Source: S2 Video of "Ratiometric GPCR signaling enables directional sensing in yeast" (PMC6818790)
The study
The authors film budding yeast (Saccharomyces cerevisiae) of the two mating types, a and α, mixed together on agarose slabs, and follow polarity proteins, pheromone receptors and signalling to ask how cells find and orient towards a partner.

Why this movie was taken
It is part of the basic description of polarity in mating cells. MATa cells carrying two polarity probes were mixed with wild-type MATα cells, which carry no probe, and imaged immediately at 30 °C. Three example cells, chosen because they mated, are shown side by side from cytokinesis (frame 1) through fusion with a partner. Top row: Bem1-GFP, a scaffold protein of the Cdc42 polarity patch. Bottom row: Spa2-mCherry in the same cells, a polarisome component that binds the formin Bni1. (The strain table lists the fluorophores the other way round, Bem1-tdTomato and Spa2-GFP.) Images are maximum projections of z-stacks, apparently in inverted grey (dark = more signal). One frame every 2 min, 100 min in all. No scale bar or clock.

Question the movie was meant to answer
Where are Bem1 and Spa2 in a mating cell over time, and how do the two probes compare?

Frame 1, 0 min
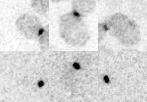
Each of these three MATa cells is finishing cytokinesis, with its polarity machinery gathered at the neck between mother and bud. Bem1 and Spa2 occupy the same place there, a single compact bar at the junction with the sister cell. From other work, Cdc42-linked scaffolds and actin-guided secretion are redirected here to build the septum, while Cdc42 itself is kept from activating too early (PMC3582507). These patches therefore report division rather than a response to a partner.

Bem1 holds the Cdc42 activator Cdc24 near active Cdc42, a positive feedback that concentrates the GTPase into a patch. Spa2 belongs to the polarisome and binds the formin Bni1, which nucleates the actin cables that carry secretory vesicles. In G1, α-factor binds the receptor Ste2, and freed Gβγ recruits Far1–Cdc24, which can bias where the patch sits. The experiment asks where both proteins go between division and fusion, and whether they go together.

Bem1 also shows a diffuse cytoplasmic pool that outlines the cell bodies, whereas Spa2 is almost all at the neck above background. Bem1 at the third cell's neck is weaker and more ragged than its Spa2, and one frame cannot show whether it is arriving or leaving. The MATα partners carry no probe, so their positions must be inferred later.

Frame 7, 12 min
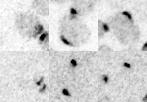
The cells leave division and begin assembling polarity sites in G1, with clusters that form, disperse and reappear elsewhere before settling. In the third cell, Bem1 gathers as a loose patch away from the neck by 4 min, Spa2 joins it at about 6 min, and both tighten by 10 min. The scaffold therefore gets there first, as expected if the Cdc42 patch recruits the polarisome. Spa2 now covers only part of the Bem1 crescent.

The second cell is less decided: Bem1 flickers at two cortical sites at 2 min, builds beside the neck at 6 min with Spa2, then weakens. By 12 min both proteins form a strong patch at the opposite side, suggesting competition for a shared pool. In the first cell, the neck signal splits into clusters on either side of the junction, probably one per sister.

Partner guidance is possible but unproven. Bem1 at the third cell's neck strengthened after 0 min, so it was probably still arriving then.

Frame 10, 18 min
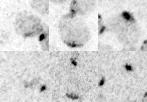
The first two cells are still searching, while the third holds its site. In the second cell, the strong Bem1 patch slides along the cortex by 14 min with Spa2 travelling with it, then spreads by 16 min into a thin, patchy arc. By 18 min, Bem1 is regathering near the middle of that arc, at the same place as broken Spa2 clusters. A strong patch at 12 min was therefore not a commitment.

The first cell loses its cluster beside the neck and builds a weak Bem1 arc farther along the cortex at 16 min. Only faint Spa2 accompanies it, and both fade by 18 min, while the sister's patch persists.

In the third cell, Bem1 condenses from a crescent into a dense patch that largely overlaps Spa2, with only slight movement. Positive feedback probably concentrates Cdc42 there, while negative feedback or vesicle delivery could disperse weaker patches elsewhere. Stronger local pheromone signalling could explain the third cell's stability, but its partner is invisible, so that remains a guess.

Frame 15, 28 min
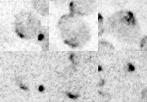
All three cells are still searching, including the third, whose site looked steady until 18 min. Its dense patch breaks up by 20 min into two Bem1 foci over a faint Spa2 arc, then Bem1 spreads into a wide crescent. By 26 min both proteins have shifted along the same flank. Spa2 is compact again at 28 min, while Bem1 remains broad and clumpy around it, so polarisome recruitment probably favours the most active part of a wider Cdc42 domain.

In the second cell, both proteins concentrate at the pole opposite the neck at 20 min, weaken by 24 min, then re-form slightly to the other side. The first cell's Bem1 clusters near the neck, scatters, and by 28 min gathers on the far cortex with weaker Spa2.

Repeated assembly and dispersal probably lets each cell sample local pheromone; other work calls this the indecisive phase (PMC9027094). Bem1 and Spa2 move together, arguing that whole polarity sites relocate, though random wandering would look similar here.

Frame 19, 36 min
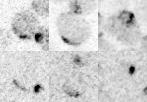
The first two cells are still relocating their polarity sites, while the third now keeps its polarisome on one stretch of cortex. In the second cell, Bem1 loosens into a faint, broad crescent at 30–32 min while Spa2 remains a compact spot. Bem1 then rebuilds as two foci and concentrates at one end of the arc by 36 min, where Spa2, now broken up, is weak and strongest toward the other end. The first cell ends similarly mismatched, with Bem1 compact at one end of a thin Spa2 arc. This qualifies my claim that the two move together: they share a region, but the polarisome probably lags when Cdc42 activity shifts.

The third cell's Spa2 stretches briefly at 32 min, then recompacts, while Bem1 keeps changing shape around it. Focused actin delivery there could mark the start of commitment, though its earlier dense patch dispersed. The first cell's neighbour is different: its patch never leaves the old neck, and since about 30 min Bem1 there has broadened by more than half. That may be a bud site rather than a mating site, because haploid cells normally bud beside their last division site (PMC3582507).

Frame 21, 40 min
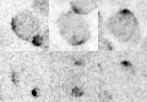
All three cells are still moving their polarity sites, including the third, so my reading at 36 min that its polarisome had settled was premature. There, Bem1 shifts its weight to the opposite arm of its horseshoe by 38 min, while Spa2 breaks into foci at both the old and new positions. By 40 min both have condensed at the new site, leaving a faint Spa2 trail toward the old flank. The polarisome seems to disassemble and rebuild where Cdc42 activity has moved, rather than sliding intact.

The second cell supports a lag: Bem1 jumps to the other end of its arc at 38 min, just as Spa2 strengthens near the end Bem1 has left. Spa2 then spreads into a broad cluster. In the first cell, Bem1 weakens, then reappears along the far flank, with Spa2 slightly behind and still diffuse. A delay of up to one frame would fit polarisome recruitment downstream of Cdc42. The neighbour's patch is opening into a small lobe with Spa2 on its outer side, as an emerging bud would.

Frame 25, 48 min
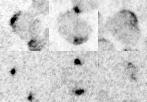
The first cell is now rebuilding its polarity site in one place, while the third has lost the compact site it had at 40 min. In the first cell, Bem1 and Spa2 condense together on the far flank by 44 min, loosen at 46 min, then re-form by 48 min at nearly the same spot. That return hints at a local bias, possibly a partner's pheromone, but earlier strong patches also dissolved. Because both proteins loosen in the same frame, the one-frame lag I proposed is not a fixed rule.

The third cell's Bem1 spreads along the shoulder from 42 min and stays broad. Its Spa2 splits into weak foci, so actin delivery is probably less focused there.

The second cell remains on the same pole, swinging between broad and compact patches; Spa2 ends dense within the Bem1 domain. Its neighbour beside the old neck concentrates both proteins into a tight spot by 48 min. The first cell's neighbour now carries a rounded, Bem1-filled lobe, about 40% of the first cell's width at 44 min, with Spa2 on one side; this is probably a new bud, though a projection seen end-on is possible. None of the three followed cells shows fusion yet.

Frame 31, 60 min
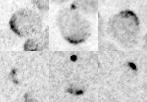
The third cell rebuilds its polarisome and holds it, while the first loses the site it seemed to favour. In the third cell, Spa2 condenses from weak foci into one compact patch by 50 min and stays on the same shoulder through 60 min. Bem1 gathers there too, then extends toward the top of the cell from 58 min. Focused actin delivery may therefore persist while the wider Cdc42 domain rearranges, perhaps favoured by local pheromone, though this cell has abandoned compact sites before.

In the first cell, both proteins remain concentrated until about 54 min, then weaken and spread; by 60 min Bem1 lines a long arc with two Spa2 foci, so the return at 48 min was not commitment. Its neighbour's lobe keeps enlarging while its Bem1 thins toward the rim and its Spa2 weakens, which fits a growing bud, although the frame edge crops it.

The second cell keeps its pole but repeatedly reshapes the site within it, consistent with local searching. Its neighbour holds Spa2 tightly focused throughout, with a smaller Bem1 spot. The three followed cells show no sign of fusion.

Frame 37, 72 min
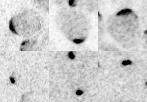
All three cells now concentrate their polarisomes, and the first two look closer to commitment. In the first, two Spa2 foci resolve into one at 62 min, near one end of the Bem1 arc, and it stays compact on that flank through 72 min while Bem1 varies around it. In the second, both proteins swing to one side of the pole at 64 min, return, then tighten from 68 min into a dense cap. That pole looks narrower by 72 min, probably because actin-guided secretion is now focused enough to begin a mating projection.

The third cell is still moving its site. Bem1 sweeps down the flank, breaks up at 66 min, then regathers toward the top. Spa2 stays compact on the shoulder until 68 min and is only partway at 70 min, when Bem1 is already strongest at the top, then joins it there by 72 min. A polarisome can therefore relocate largely intact behind Bem1, unlike the breakup and rebuilding at 40 min. Stronger pheromone signalling could be stabilising these sites, but the partners remain invisible, and none of the cells shows fusion.

The lobe on the first cell's neighbour has nearly lost its Spa2 while still enlarging, so it is more likely a bud than a mating projection.

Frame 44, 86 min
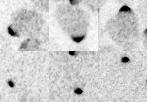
All three cells now hold their polarity sites and grow from them, the clearest commitment so far. For 14 minutes no Bem1 cap disperses and no Spa2 patch breaks up, and the polarisomes shift only about a fifth to a half as far between frames as they did at 24–60 min. The third cell changes most: Bem1 contracts from a broad arc to a cap by about 78 min, elongated Spa2 becomes a rounder spot, and the top of the cell narrows into a blunt projection by 86 min. The second cell's pole also tapers further beneath its cap. In the first, Bem1 condenses toward the lower flank by 74 min and Spa2 shifts slightly with it, then a small shoulder bulges out there.

Spa2 sits as a compact spot within the wider Bem1 cap, so actin-guided secretion is probably confined to the tip. Steady pheromone from an adjacent partner could stabilise the sites, but growth itself may also reinforce them. No Bem1 spreads into a partner, so fusion is not yet evident.

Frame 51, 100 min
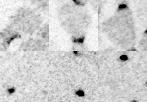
The first cell fuses with its partner at about 92 min and the second at about 98 min. In the first, cytoplasmic Bem1 drops by roughly a third between 90 and 92 min, just as diffuse signal rises in the space beyond the projection, and both changes last. The neighbour's cytoplasm does not dim. The MATα cell makes no probe, so MATa cytoplasm must have flowed into it, revealing the partner right against the chosen flank. By 96 min the Bem1 cap itself spreads across the junction, then thins to a strip along one edge, while Spa2 remains a compact spot there.

In the second cell, signal appears beyond the tip at 98 min while the cell's own cytoplasm dims, falling by more than a third by 100 min as the cap flattens into a broken band. Opening of a fusion pore explains both. The third cell's projection extends a little beneath a stable cap; its cytoplasm dips only in the last frame, and its tip is too close to the frame edge to show mixing, so its fusion stays uncertain.

The first two polarisomes thus held position for roughly 30 minutes before fusion, supporting commitment towards partners. Focused secretion there probably delivered wall-digesting enzymes and fusion proteins, but neither probe shows that cargo.

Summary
A MATa cell finds a partner by assembling a Cdc42 polarity site, reported by Bem1, that recruits the polarisome, reported by Spa2, to focus actin-guided secretion. At 0 min both proteins mark the division neck. From about 4 to 60 min they assemble, spread, dissolve and re-form at other cortical sites. Even dense patches are abandoned, as in the second cell after 12 min and the third after 18 and 40 min. Between about 62 and 72 min the polarisomes become compact and reach the regions they will keep. By 86 min all three cells grow from these sites. Cytoplasmic Bem1 drains into the first cell's partner from 92 min and the second's from 98 min, as each cell's own cytoplasm dims by about a third; the third shows a projection without clear mixing. Other work calls these stages indecision and commitment, guided by pheromone through Far1–Cdc24 (PMC9027094). This movie shows neither pheromone nor receptor activity, and unlabelled partners are revealed only by mixing.

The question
Bem1 and Spa2 occupy the same regions throughout: neck (0 min), wandering cortical sites (4–60 min), then one stable site leading to the projection or fusion zone (72–100 min). Spa2 is usually more compact, with little cytoplasmic signal, whereas Bem1 often forms a broader crescent or cap (28 and 72 min). They can briefly mismatch within that region (36–40 min). The movie answers the location question clearly for three cells chosen because they mated. It answers the comparison only partly: during the search the two patterns match best in the same frame, and Bem1 leads consistently only in the first cell, so any usual lag is near or below two minutes. Probe brightness, projection and uncertain fluorophore assignment could alter apparent width and order.

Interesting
1. The first cell's neighbour keeps its patch beside the old neck from about 12 min, then grows a lobe from about 34–44 min whose Spa2 is gone by about 80 min. This is probably a bud: haploids bud beside their last division site (PMC3582507), and buds in the paper's S1 movie show the same Bem1 pattern. Sisters from one division may thus take different fates, one budding and one mating. I am fairly sure of the bud, though it is cropped. Track mother–daughter pairs with a G1-exit marker and labelled MATα cells.

2. Polarisomes relocate in two ways: the third cell's Spa2 breaks into foci and rebuilds at 38–40 min, but shifts largely intact behind Bem1 at 68–72 min. Focused secretion may make later sites more cohesive. I am moderately sure of the difference, from one cell. Image every 10–20 seconds, with and without Bni1 or acute actin disruption.

3. After mixing, the first cell's Bem1 forms a strip along one edge of the junction while Spa2 stays compact there. In the S1 movie, one zygote keeps Bem1 at the junction for about 10 min after fusion, then along the edges of the widening neck. Polarity may outlast pore opening to remodel that neck, or the proteins may simply be dispersing slowly. The strip is clear, its function a guess. Follow zygotes longer with a membrane marker, and inhibit Cdc42 after fusion.

